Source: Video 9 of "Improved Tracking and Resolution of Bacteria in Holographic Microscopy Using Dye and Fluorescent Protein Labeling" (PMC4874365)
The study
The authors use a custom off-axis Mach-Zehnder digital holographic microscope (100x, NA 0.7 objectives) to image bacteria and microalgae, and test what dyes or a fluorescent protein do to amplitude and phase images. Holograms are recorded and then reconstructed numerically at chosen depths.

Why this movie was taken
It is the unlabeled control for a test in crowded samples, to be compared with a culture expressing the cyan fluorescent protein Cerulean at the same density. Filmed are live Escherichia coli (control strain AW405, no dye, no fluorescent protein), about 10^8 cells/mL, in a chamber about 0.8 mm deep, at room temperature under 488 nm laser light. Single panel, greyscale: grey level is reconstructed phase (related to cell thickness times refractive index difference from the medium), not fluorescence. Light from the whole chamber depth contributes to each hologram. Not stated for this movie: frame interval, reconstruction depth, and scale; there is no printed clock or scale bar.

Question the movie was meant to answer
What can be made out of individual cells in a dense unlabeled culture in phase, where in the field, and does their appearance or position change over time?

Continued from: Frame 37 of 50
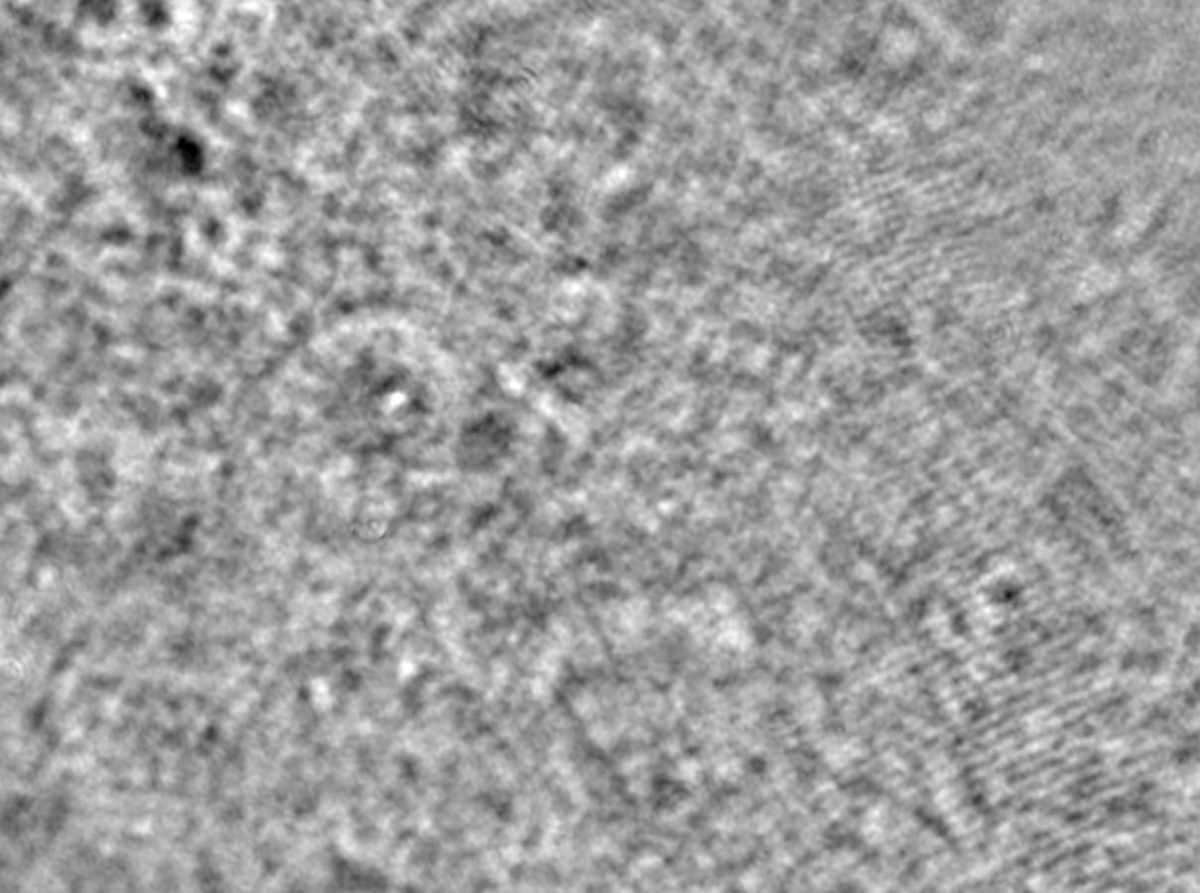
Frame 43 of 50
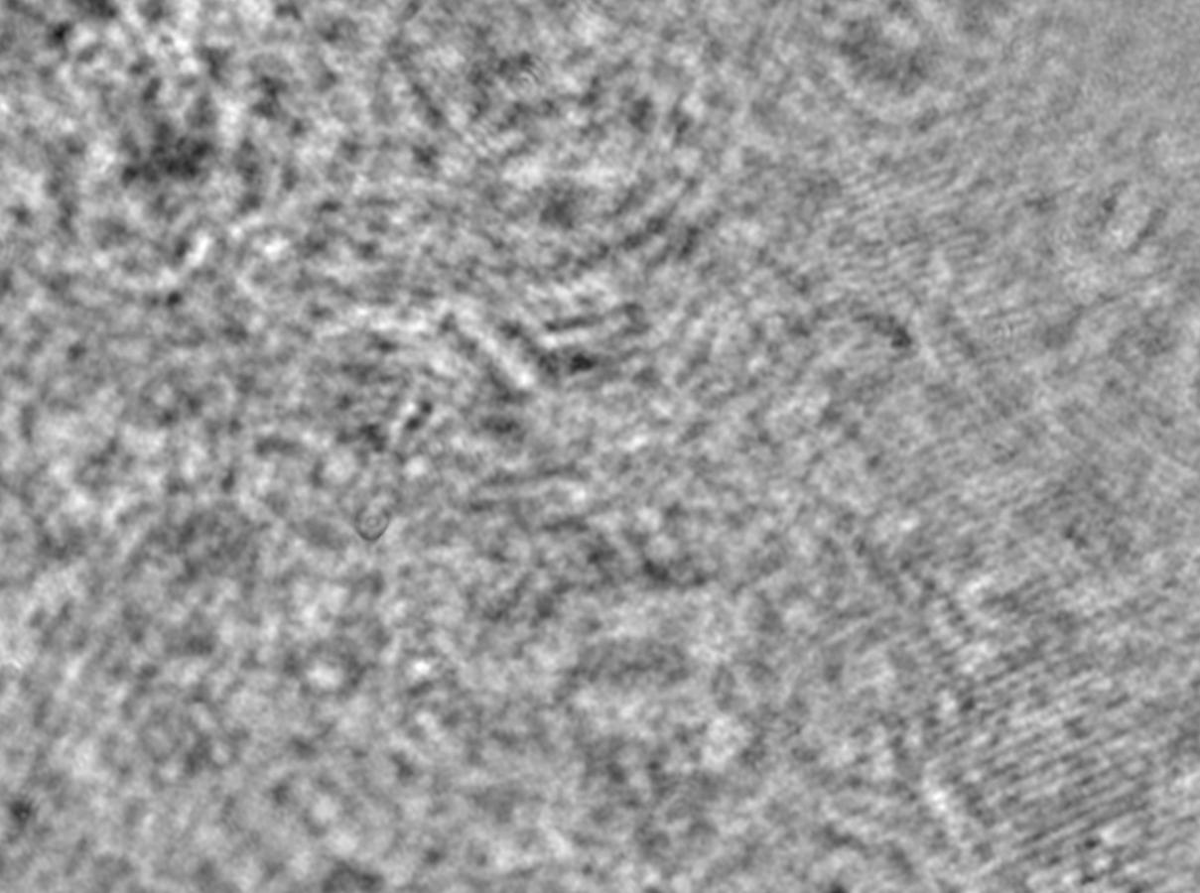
The longer oblique rod is still advancing. It sharpens from frame 40, stands out at 42 as a bright bar with a dark flank, and dims slightly at 43, having moved about half its length toward its upper-left end since 37. Its body has steepened by about ten degrees compared with frames 12-16, and its path has bent the same way, so the cell still travels where its body points. Moving along a slowly turning axis over so many frames, while nearby objects reversed theirs, favours slow self-propulsion, probably flagellar, though a curving local flow that aligns and carries the rod is not excluded.

Other probable cells change depth or tilt without travelling. The dark spot at upper left spreads into a diffuse patch by 40, as expected on leaving focus, and the one at lower right is gone by 43. Below the former, a short bright body seems to swing from one slant through upright to the other between 40 and 43, which suits a rotating rod.

The compact body inside the broad rings sinks a little farther by 40, then stretches into a short oblique body by 43. This is what a rod would show on tipping from nearly end-on toward the image plane, and it makes a cell more likely than a round particle. Nearly horizontal stripes beside the long rod may be a second cell or interference. The sharp-edged ring keeps its place, and the crowd stays unresolved.

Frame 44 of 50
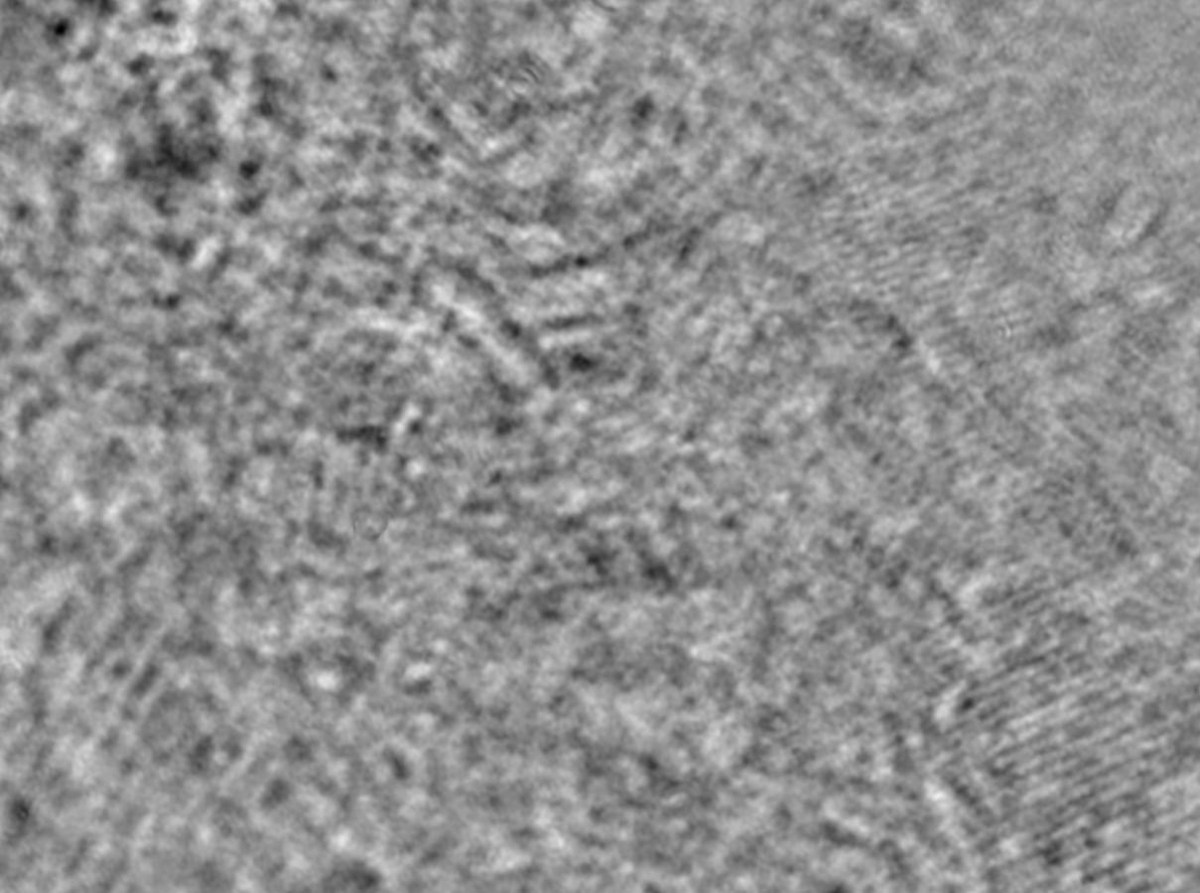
Over this single frame step the long oblique rod, the best candidate for a resolved cell, stays visible and keeps its angle, but its bright body becomes broader and longer. Its upper-left end reaches farther by about a third of its former length while its lower end hardly moves, so a change in depth or tilt, or overlap with a neighbour's wave, must contribute, even if the front has also stepped forward. It neither strengthens nor weakens the case for slow swimming.

The nearly horizontal stripes beside it form a stack of roughly parallel bands, which makes interference more likely than the second cell I suggested. Two short oblique bodies to its left, one beneath the diffuse dark patch and one nearer the rod, hold their place and slant over this step, so the first shows no further rotation. The second is the compact body that sank through the broad rings and then stretched. They could be cells held or moving slowly near focus.

The sharp-edged ring fades almost completely in place while the surrounding mottle reshuffles, consistent with a fixed speck whose contrast depends on the waves crossing it. Most of the crowd remains unresolved.

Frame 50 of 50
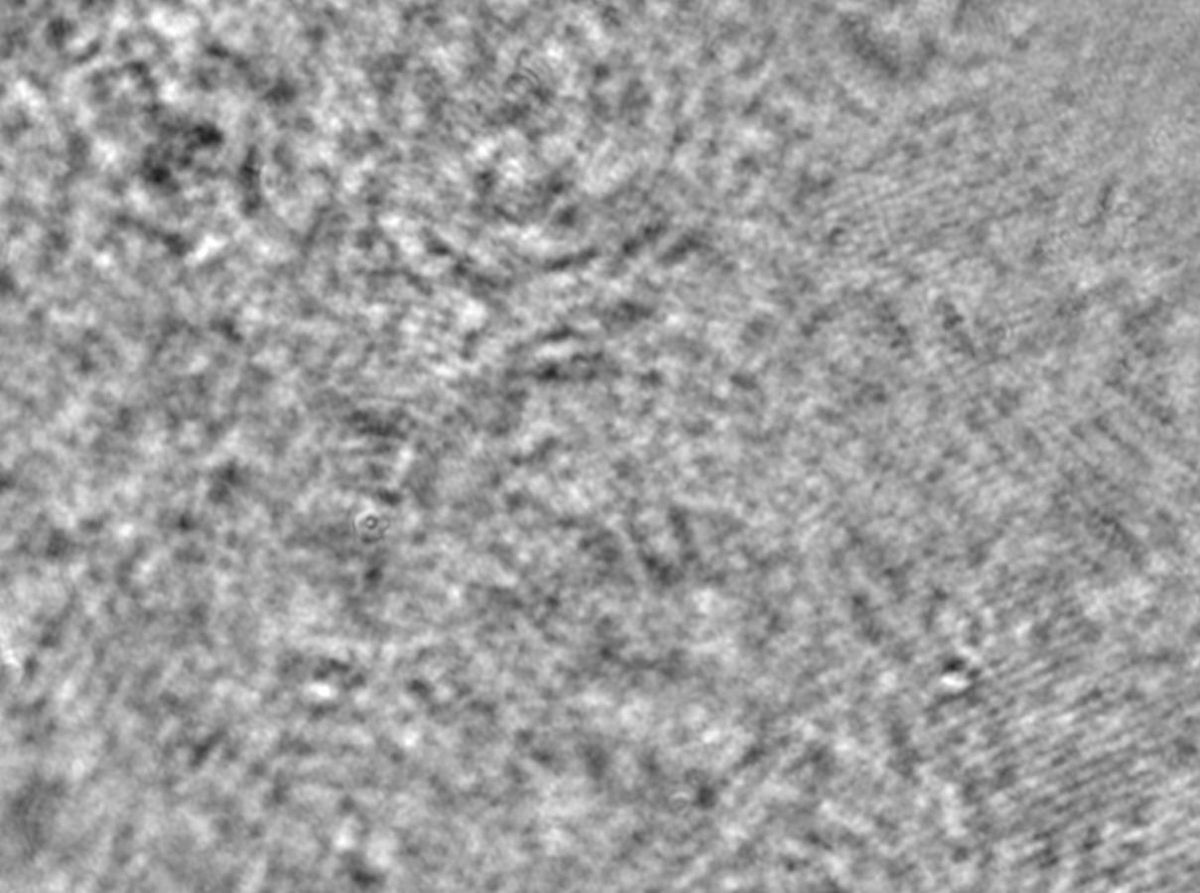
The long oblique rod, the best-followed probable cell, drops out of view: its bright body loses its lower half at frame 45, then dissolves into mottle by 47, leaving only dark traces. Its upper-left end is still slightly farther forward at 45, so part of the reach seen at 44 was probably real advance and part of the extra length transient overlap with neighbouring waves. The cell may have left focus or tilted; slow swimming stays likely but unproven.

The short oblique body nearest that rod, the one that crossed the broad rings, lengthens and peaks at 49, then fades at 50. Its lower end reaches farther down as it does so. A rod tipping into and out of the plane while still travelling slowly would look like this, though the lengthening makes its last steps hard to measure. The body beneath the diffuse dark patch persists nearly in place, lying slightly flatter.

At lower right, a bright body with a dark partner beside it at frame 45 becomes a round bright spot by 47 and then a bright spot with the dark partner above it at 49 and 50. The pair's quarter-turn could be a rod rotating near focus or turning end-on, or a shift in overlapping waves.

The sharp-edged ring returns in place at 50, fitting a fixed speck. To the end, only a few candidate cells stand out briefly from the dense unlabelled crowd.

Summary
Live *E. coli* AW405 cells fill a deep chamber, and each body delays light only slightly through its dense cytoplasm. Because many cells at different depths scatter at once, most of the population appears as phase mottle that rearranges gradually throughout frames 1–50 (several frames are exact repeats, 36 being distinct). A few probable cells emerge briefly. The clearest, a long oblique rod, appears over frames 10–12 and travels roughly along its own axis to about frame 45, covering about four of its lengths. Its pace varies about twofold, and body and path turn together by about ten degrees. It fades and returns on the way, then dissolves by 47. A compact bright body near the broad rings moves the other way, downward by about three of its widths between frames 12 and 40, then stretches into a short oblique body (43–49). Other candidates stay roughly in place while changing visibility or slant: an upright rod (12–16), a compact bright spot at lower centre (fading by 25), dark spots that creep together one way and then back (27–37), and a short body that seems to rotate (40–43). The shared creep suggests a slight movement of sample or fluid. Slow swimming best explains the long rod, but local flow is not excluded. One sharp-edged ring that never moves is probably not a cell.

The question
The movie answers partly. Individual cells in dense, unlabelled culture are mostly unresolved; a handful of rods or compact spots stand out, and only for a limited time. Candidates include the long rod, moving from right of centre to left of centre (frames 16, 26, 43), the body descending through the broad rings left of centre (20, 33, 43), the upright rod at right (16), the dark spots at upper left and lower right (26) and the bright spot with a dark cap at lower right (50). Appearance and position both change: two bodies travel, while others fade, sharpen or tilt nearly in place. No frame proves that a candidate is a cell, and speed, size and depth cannot be assigned. Any advantage of Cerulean needs the companion movie.

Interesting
1. The long rod travels for more than 30 frames with only a gentle turn and no evident tumble. It could be one long smooth run, or passive drift in a curving flow. In other work, elongated *E. coli* turn through smaller angles when they tumble [PMC5435708], so a long cell might also turn without an obvious tumble. Swimming is moderately likely. Recover the frame interval and scale, track in depth, and compare with non-flagellated mutants or beads.

2. The same rod looks longer than the short bodies nearby. It could be a cell near division, a filament, a joined pair, or a short cell stretched by defocus. Confidence is low. Refocus the hologram through depth, then measure length and look for a constriction or septum, using a membrane dye in a parallel sample.

3. Compact candidates change look abruptly: the descending body is a plain spot, a ringed spot and then a short rod, and others switch between bright and dark while barely moving. They could be cells pivoting between end-on and side views, or crossing focus. Confidence is low, since overlapping waves can do the same. Reconstruct a depth series, dilute the culture, and compare with deliberately tethered and killed cells.

